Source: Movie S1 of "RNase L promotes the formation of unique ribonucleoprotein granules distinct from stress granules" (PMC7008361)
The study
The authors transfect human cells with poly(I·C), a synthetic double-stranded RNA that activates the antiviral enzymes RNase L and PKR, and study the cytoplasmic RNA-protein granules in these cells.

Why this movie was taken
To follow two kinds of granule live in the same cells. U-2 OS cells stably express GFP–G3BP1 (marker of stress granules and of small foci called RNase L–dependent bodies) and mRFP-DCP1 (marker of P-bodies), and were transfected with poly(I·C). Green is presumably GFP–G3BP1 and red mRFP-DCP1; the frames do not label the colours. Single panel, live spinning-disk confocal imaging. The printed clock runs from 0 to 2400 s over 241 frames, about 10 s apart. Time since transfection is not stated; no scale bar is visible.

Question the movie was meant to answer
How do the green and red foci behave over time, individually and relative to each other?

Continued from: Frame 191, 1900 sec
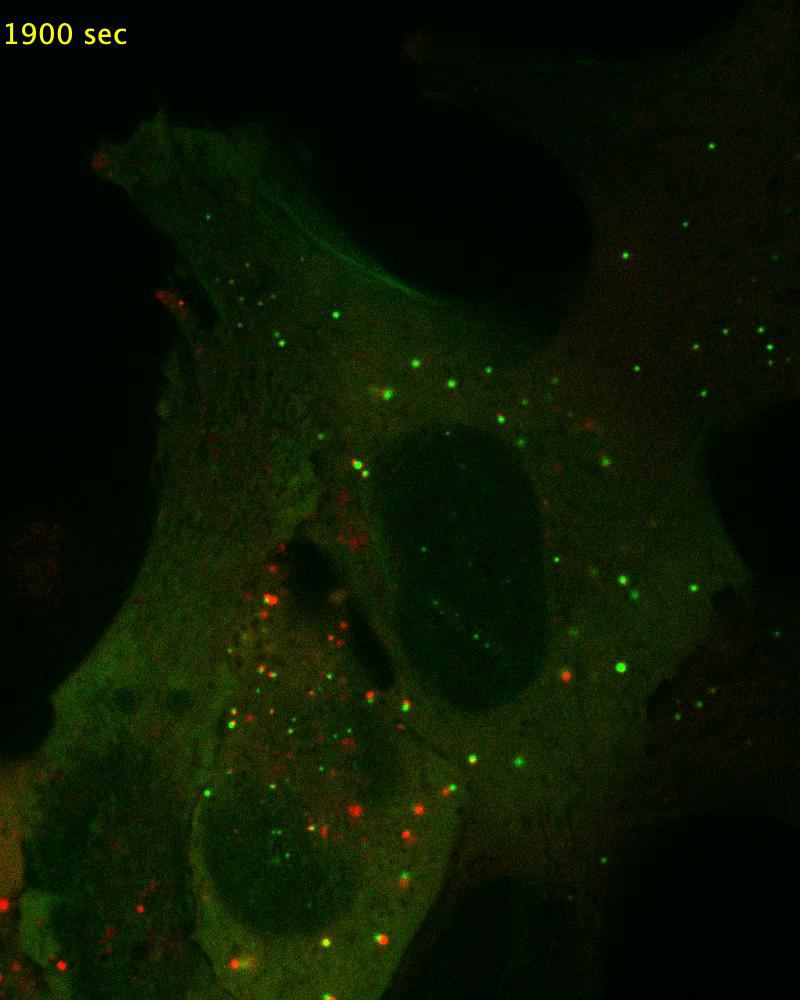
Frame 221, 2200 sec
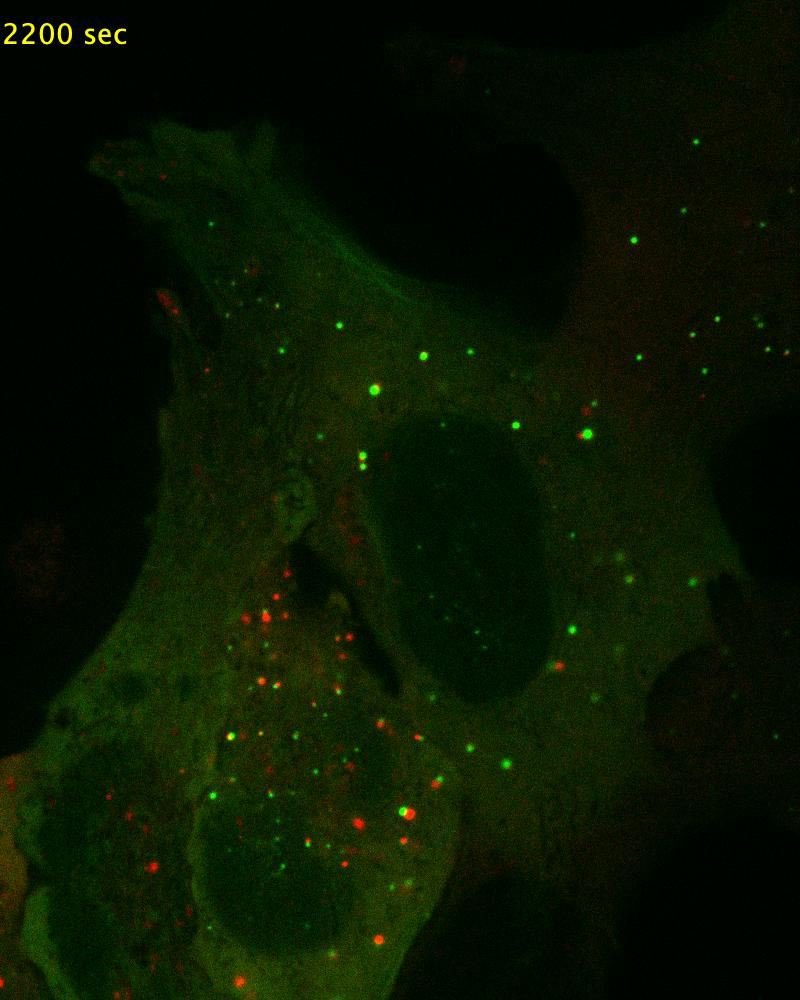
The RNase L–dependent bodies keep their P-body contacts, and most apparent losses look like bodies leaving focus. In the compact cell, the G3BP1 body that had just faded beside a large P-body at 1900 s is sharp again by about 1940 s, in the same place. They remain docked to 2200 s as the G3BP1 body pivots to the P-body's flank, each keeping its own marker. The neighbouring doublet also persists, now for at least 550 s. Right of the large nucleus, a pair is docked from about 1960 s and stays together to at least 2120 s before both halves blur, so its disappearance does not show release. A larger G3BP1 body nearby keeps no visible P-body throughout, so contact remains optional.

Beside the upper left of the large nucleus, two G3BP1 bodies stay close for 300 s and rotate about each other without fusing; the upper one also carries DCP1 signal at its side. Adhesion outpacing coalescence, or a slow, stiff surface, could explain that. The long-lived doublet at the nucleus's lower-left edge blurs as a unit from about 1930 s, which favours loss of focus over release. Nuclear foci keep their pattern; no large stress granules form.

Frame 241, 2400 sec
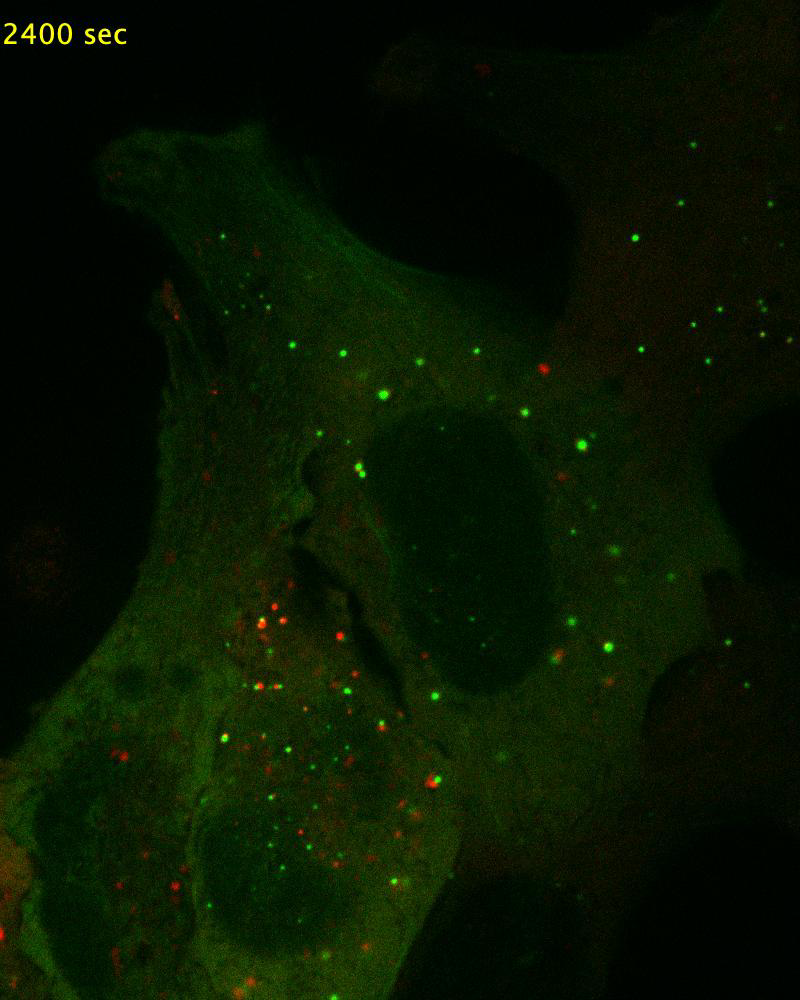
The RNase L–dependent bodies end the movie as they began, small and separate from P-bodies, while many still touch them. Beside the upper left of the large nucleus, two G3BP1 bodies have stayed neighbours for about 540 s, with a gap opening at about 2240 s and closing again by 2260 s, and now sit obliquely, still as two. The upper one keeps some DCP1 signal at its side, probably a small docked P-body. Such long association without merging suggests stiff or slowly exchanging surfaces, or links through other material.

In the compact cell, the doublet at the upper right edge has now held for at least 750 s. Its neighbour stays docked until about 2340 s; then the G3BP1 half fades while the P-body remains, through focus or release. Right of the large nucleus, one G3BP1 body shows no visible P-body to the end, so dependence on P-bodies remains unlikely.

Nuclear foci roughly keep their pattern. Large stress granules never appear during these 40 minutes, consistent with sustained mRNA loss.

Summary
These U-2 OS cells are probably well into their poly(I·C) response when the movie starts. From other work, RNase L cuts the mRNA that large stress granules need, and small, spherical G3BP1-containing bodies assemble instead; they form without PKR, eIF2α phosphorylation or even G3BP1 itself, which here serves as a marker (PMC11234502). The cells fit this: small, round G3BP1 bodies are present at 0 s, and no large stress granules form by 2400 s. The lower-left cell keeps G3BP1 mostly diffuse, so activation probably differs between cells.

G3BP1 bodies and P-bodies dock side by side, pivot and only sometimes part. Above the large nucleus, one G3BP1 body keeps at least one P-body for about 1000 s or more; doublets below the nucleus, at its notch and in the compact cell last from about ten minutes to over twenty. Visible foci of both kinds become fewer around the large nucleus, mostly before about 1000 s; focal drift probably explains part of that.

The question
The movie answers it largely. Individually, both kinds stay small and round and move mostly locally. Two G3BP1 bodies beside the notch probably coalesce (800–850 s), passing through an elongated shape to a larger round one, as liquid-like bodies would; two P-bodies in the lower-left cell meet repeatedly (about 970–1150 s) and part unmerged.

Relative to each other, about 35–55% of cytoplasmic G3BP1 bodies touch a P-body at any time, against 3–10% expected by chance. Touching pairs that could be followed were still together four minutes later in at least 95% of measurements, whereas nearby pairs that were not touching often changed their spacing. Contact is therefore extensive and usually stable, yet the markers do not blend: they overlap and then reappear side by side, which favours adhesion at mobile surfaces. Release does occur, as at about 210–240 s, and partners can be recaptured. Some G3BP1 bodies have no visible P-body for minutes, so contact is optional for persistence. Pairs lost from view cannot be timed, one optical section cannot exclude stacking, and there is no RNase L-deficient comparison.

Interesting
First, P-bodies around the large nucleus fall to about a quarter to a third of their starting number and G3BP1 bodies to about half, mostly by 1000 s, while P-bodies persist in the compact cell. Bleaching of mRFP to about 15–20% dims the rest but should not alone remove so many. Loss of P-bodies to RNase L is a poor explanation, because in A549 cells RNase L activation left P-body number and size unchanged (PMC9058542). A change of focal plane, with some coalescence, is more likely; confidence is moderate, and z-stacks would test it.

Second, G3BP1 foci without obvious DCP1 lie within the large nuclear outline and largely keep their pattern from 1000 s onward; similar foci appear in the compact cell's nucleus. G3BP1 may condense on nuclear RNA. Confidence is moderate that they are confined, low that they are intranuclear; z-stacks with a lamin marker and endogenous G3BP1 staining would decide.

Third, like bodies have mixed fates: the notch bodies apparently coalesce within about 40 s, but two G3BP1 bodies beside the large nucleus stay neighbours for about 540 s (1860–2400 s), apart from a brief gap, without merging. A P-body docked on the upper one, or ageing of the surfaces, could oppose fusion. Confidence is moderate for both events, low for the cause; photobleaching recovery of single bodies and faster volumetric imaging of contacts would test it.

